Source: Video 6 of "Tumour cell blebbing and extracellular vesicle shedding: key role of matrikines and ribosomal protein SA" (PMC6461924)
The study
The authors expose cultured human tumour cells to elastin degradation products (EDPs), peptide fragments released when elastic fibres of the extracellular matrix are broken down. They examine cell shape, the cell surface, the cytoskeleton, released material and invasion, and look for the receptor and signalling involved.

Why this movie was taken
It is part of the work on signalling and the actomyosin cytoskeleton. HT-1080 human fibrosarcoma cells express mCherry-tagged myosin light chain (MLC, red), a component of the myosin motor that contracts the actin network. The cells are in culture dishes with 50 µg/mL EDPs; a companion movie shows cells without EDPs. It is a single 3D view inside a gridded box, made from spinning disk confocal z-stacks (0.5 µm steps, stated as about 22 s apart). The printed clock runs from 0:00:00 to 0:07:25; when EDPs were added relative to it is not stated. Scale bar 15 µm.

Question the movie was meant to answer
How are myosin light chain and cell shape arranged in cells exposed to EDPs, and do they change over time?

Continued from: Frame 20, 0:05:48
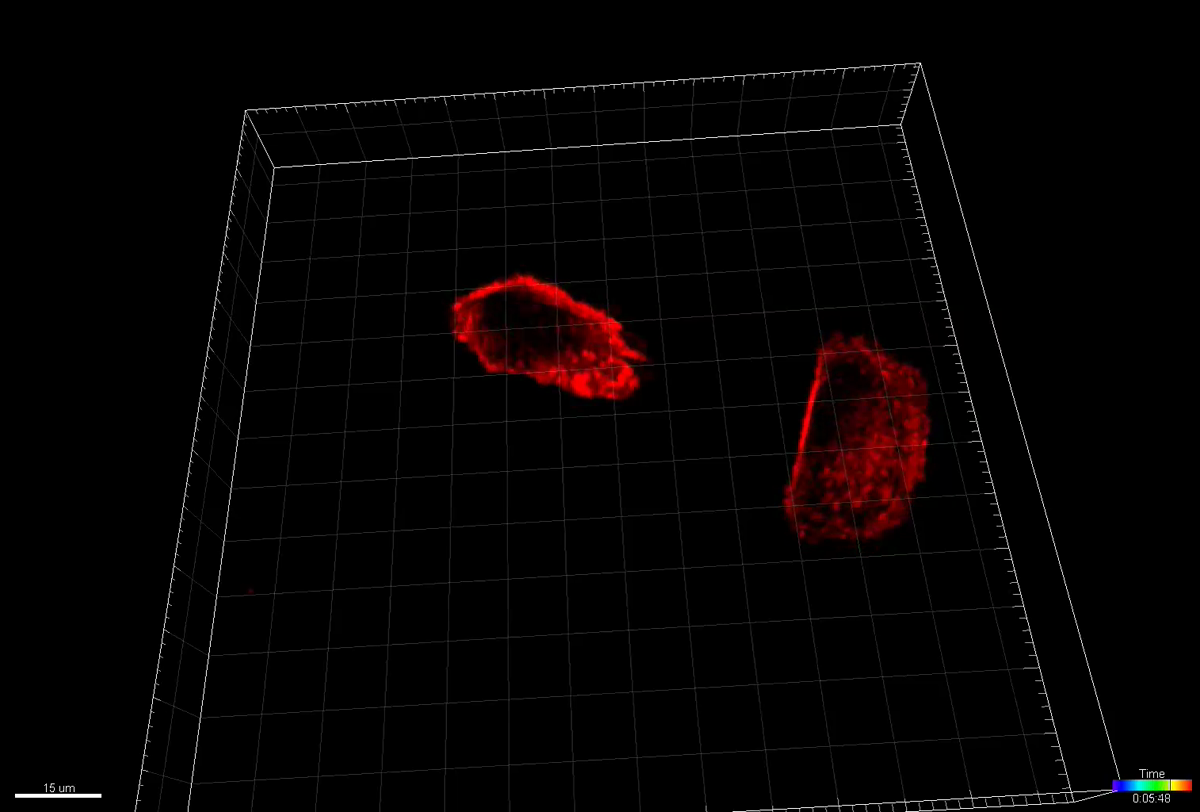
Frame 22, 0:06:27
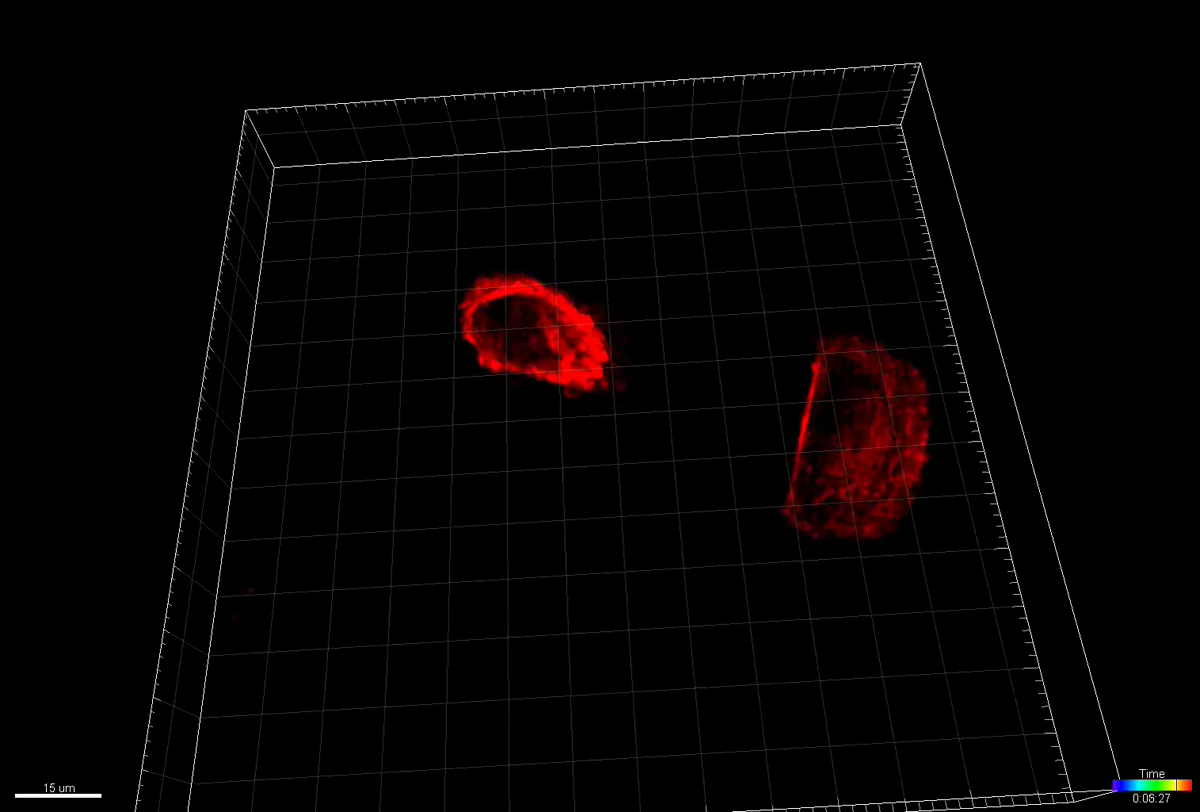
The compact cell now pulls in its blebbing pole and starts to round up, giving back the ground that pole held. The lower lobe squares off and loses about 2 µm by 6:08; over the next 19 s the pole, including its pointed projection, pulls back about 5–6 µm, while the rear draws in by only 1 µm. MLC packs into the shortened pole and forms a thicker, nearly continuous ring around the dim centre, as expected if cortical tension rises and front adhesions give way. The bright outline hardly shrinks between 6:08 and 6:27 because the upper rear swells as the pole withdraws, while the summed MLC signal rises by nearly a tenth. Crowding into a smaller footprint therefore does not by itself explain the brighter ring; recruitment or a change in cell height may. This net retraction weakens the first reading of forward migration.

A dimmer MLC fringe appears outside the ring at the upper rear, possibly small blebs or cortex at another height; faint haze beyond the pole may be new blebs or retraction fibres.

The larger cell stays spread and keeps its cable, while its coarse puncta give way to finer, partly linear MLC, consistent with continued bundle remodelling.

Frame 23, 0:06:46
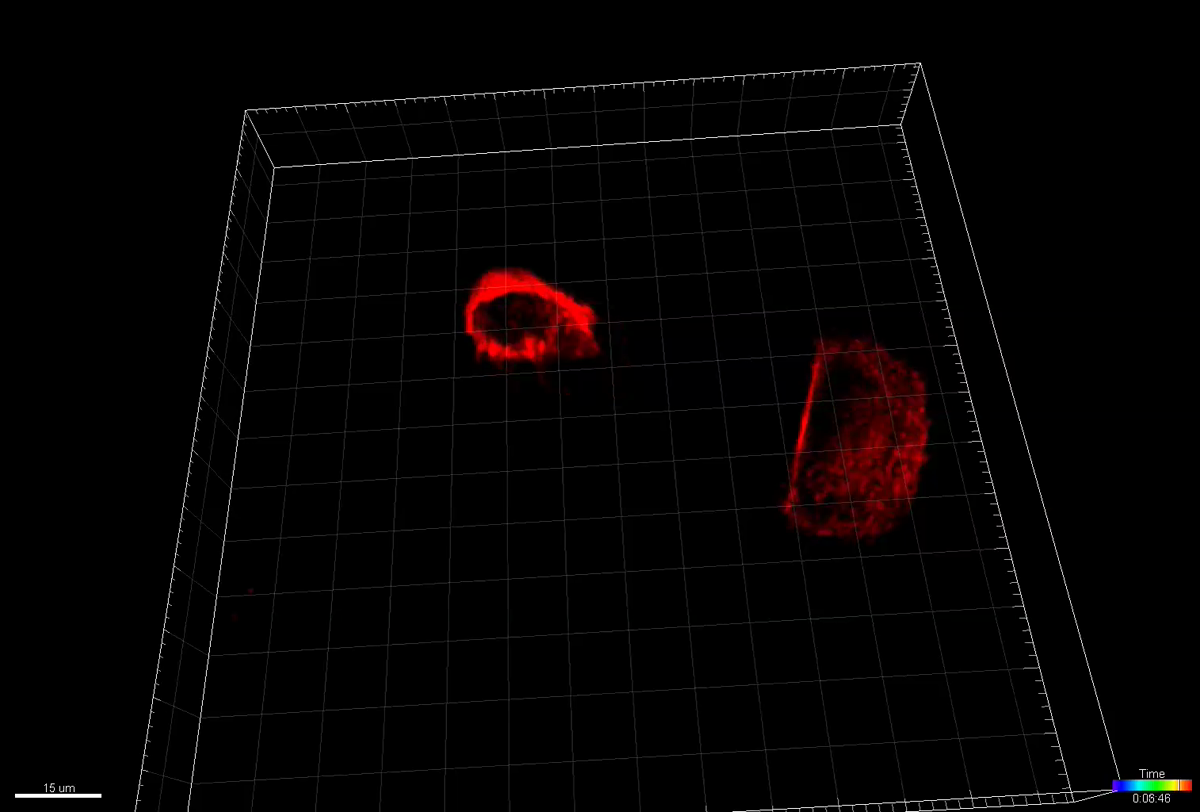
The compact cell keeps contracting towards a rounder shape, now mostly by hauling in the lower part of its pole. That corner withdraws by about 8 µm in 19 s and the underside nearer the rear by 2–3 µm, while the rear itself barely shifts, as expected if adhesions near the pole release and the tensioned cortex recoils towards an anchored rear. In other interphase cells, partial loss of adhesion triggers actomyosin-driven rounding that leaves retraction fibres behind [PMC10165398]. Faint MLC strands remain below the withdrawn margin, more like such fibres than new blebs.

MLC leaves the pole's lower corner as a small, dim point and forms a thick arc along the upper side and a ragged band below, framing a smaller, rounder dim centre. The summed MLC signal drops by over a quarter, in step with the outline, and the average brightness stays flat, so the arc is not simply the same myosin concentrated. Some is probably hidden along the line of view in a taller cell. Without a membrane marker, a thin MLC-poor edge could also remain where the corner was. The upper-rear fringe fills with MLC and bulges outward by only about 1 µm, so it is more likely sloping cortex, or a bleb recruiting myosin, than fresh bare blebs.

The larger cell remains spread beside its unchanged cable, with fine, curved MLC lines in its lower half, so the rounding is not shared.

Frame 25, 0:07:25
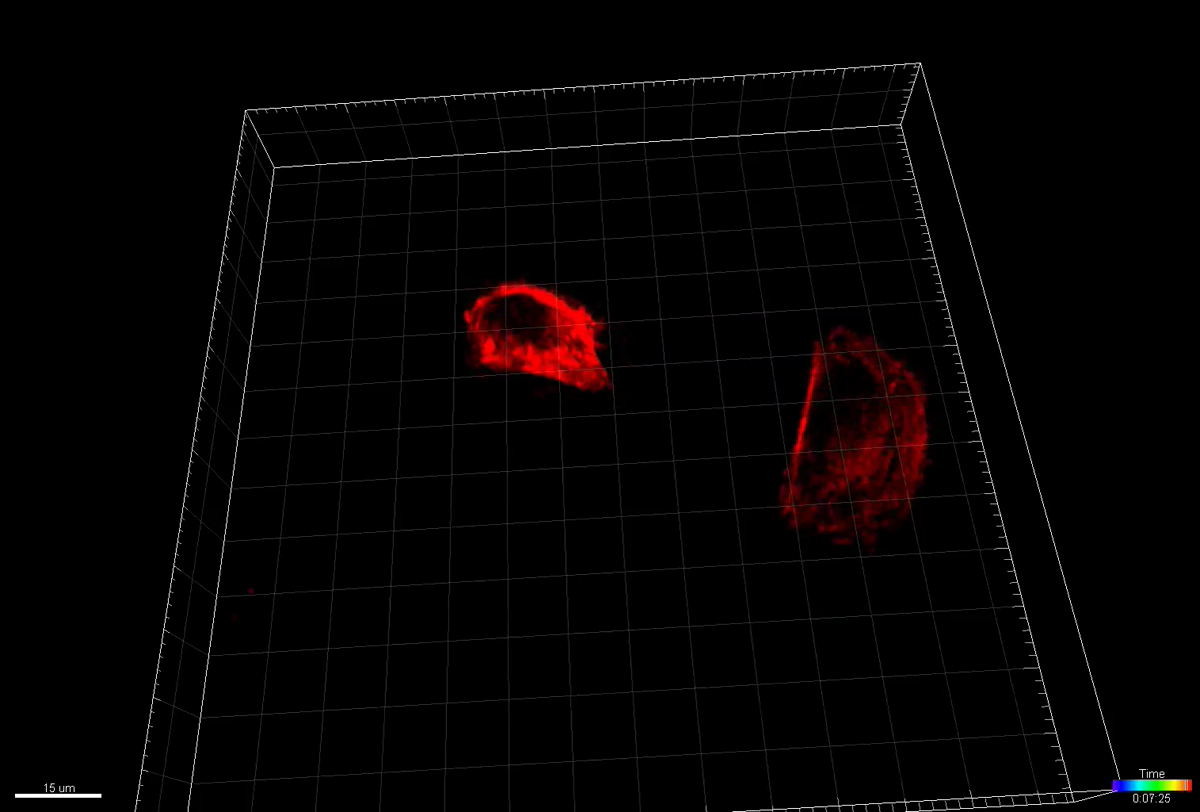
The compact cell stops rounding up and re-extends its lower margin, so the contraction was a passing phase rather than detachment. By 7:05 a dim wedge reaches out about 8 µm at the lower pole, while the underside nearer the rear moves out by 2–3 µm, covering ground where faint strands lay. The wedge's corner stops within about 1 µm of where it stood at 6:27. By 7:25 MLC has filled the wedge without moving its tip, and dense puncta span the lower half of the cell. Myosin again arrives after protrusion, as in a bleb, but the tapered shape, the lack of withdrawal and the return to the same corner fit re-spreading along retraction fibres better, or myosin refilling a thin edge that never left.

The upper-rear swelling meanwhile recedes by 2–3 µm and its thick arc thins, consistent with a myosin-loaded bleb being pulled back. Fine projections now fringe that arc.

The larger cell's cable persists but fades and frays at its lower end, where the corner and adjoining margin spread 1–2 µm, probably as that anchorage remodels.

Over the movie, MLC and shape are dynamic mainly in the compact cell, which shortens from the rear and loses about a third of its outline while its front ends about where it began. Two cells without the control cannot show that EDPs cause this.

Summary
Myosin II tensions the cortex and anchored bundles of these fibrosarcoma cells, and the two cells spend that force differently. The compact cell pushes out a dim bulge at the upper shoulder of one pole by 0:39, loses it by 0:58 and absorbs its tail by 1:56. The same pole bulges at its lower corner at 2:54 and 4:31, and at the upper shoulder again at 5:10. Each bulge has largely gone one frame later, and after the later ones MLC outlines or packs the margin left behind. This fits blebs whose cortex reassembles and contracts, although the withdrawal is faster than usually described and thin actin-driven lobes are not excluded. By 6:27 the pole pulls back and MLC forms a thick ring. By 6:46 the lower corner has withdrawn by about 8 µm; a wedge returns to the same place by 7:05 and fills with MLC by 7:25. The cell shortens from the rear but its front ends about where it began.

The larger cell stays spread. It withdraws a side spike to a nub by 1:56, and MLC along that flank becomes a straight cable that persists to the end, probably strung between remaining adhesions, while other lines break into puncta and re-form as finer strands.

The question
The movie partly answers the question. In cells exposed to EDPs, MLC lies mainly at the margin, as a patchy rim in the compact cell and as a cable, lines and puncta in the larger one (0:00, 1:56, 3:52). Both MLC and shape change within minutes. The compact cell shows this best, from tailed to almond-shaped (0:00 to 1:56) and then to a shortened cell with a thick MLC ring (6:27). The larger cell changes mainly along one flank (0:00 to 3:52). In the companion movie without EDPs, cells also carry MLC as marginal rings and bands, so that arrangement is not special to EDPs. Its three brighter cells show no brief dim bulge of this kind over 22 min, and their outlines change less between frames although those frames are further apart. That contrast fits more blebbing with EDPs, but it rests on one compact cell against three. EDP timing is unknown, and MLC location does not report its phosphorylation, so the cause stays open.

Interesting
First, bulges recur at two corners of one pole, about 20 µm apart: the lower corner at 2:54 and 4:31, and the upper shoulder at 0:39 and 5:10. A corner already filled with MLC puncta bulges again at 4:31, so myosin there does not simply block the next bleb. I am moderately confident in the recurrence but not in the mechanism. Faster imaging with membrane, actin and ezrin markers, plus laser ablation of the cortex, would test it.

Second, the larger cell's cable sharpens as its spike retracts. Losing an intermediate adhesion may load the remaining anchors and align myosin between them. I am fairly confident in the sequence, less in the cause. Paxillin imaging would show the adhesions, and recoil after cutting the cable would measure its tension.

Third, the compact cell's lower corner vanishes from the MLC signal at 6:46 and is back in the same place by 7:05, while the summed signal falls by over a quarter and then largely recovers. It may recoil and re-spread along retraction fibres, or briefly rise or lose myosin over a thin edge that stays put. I am confident in the change but not in which reading holds. A membrane marker and side views of the z-stack would separate them.

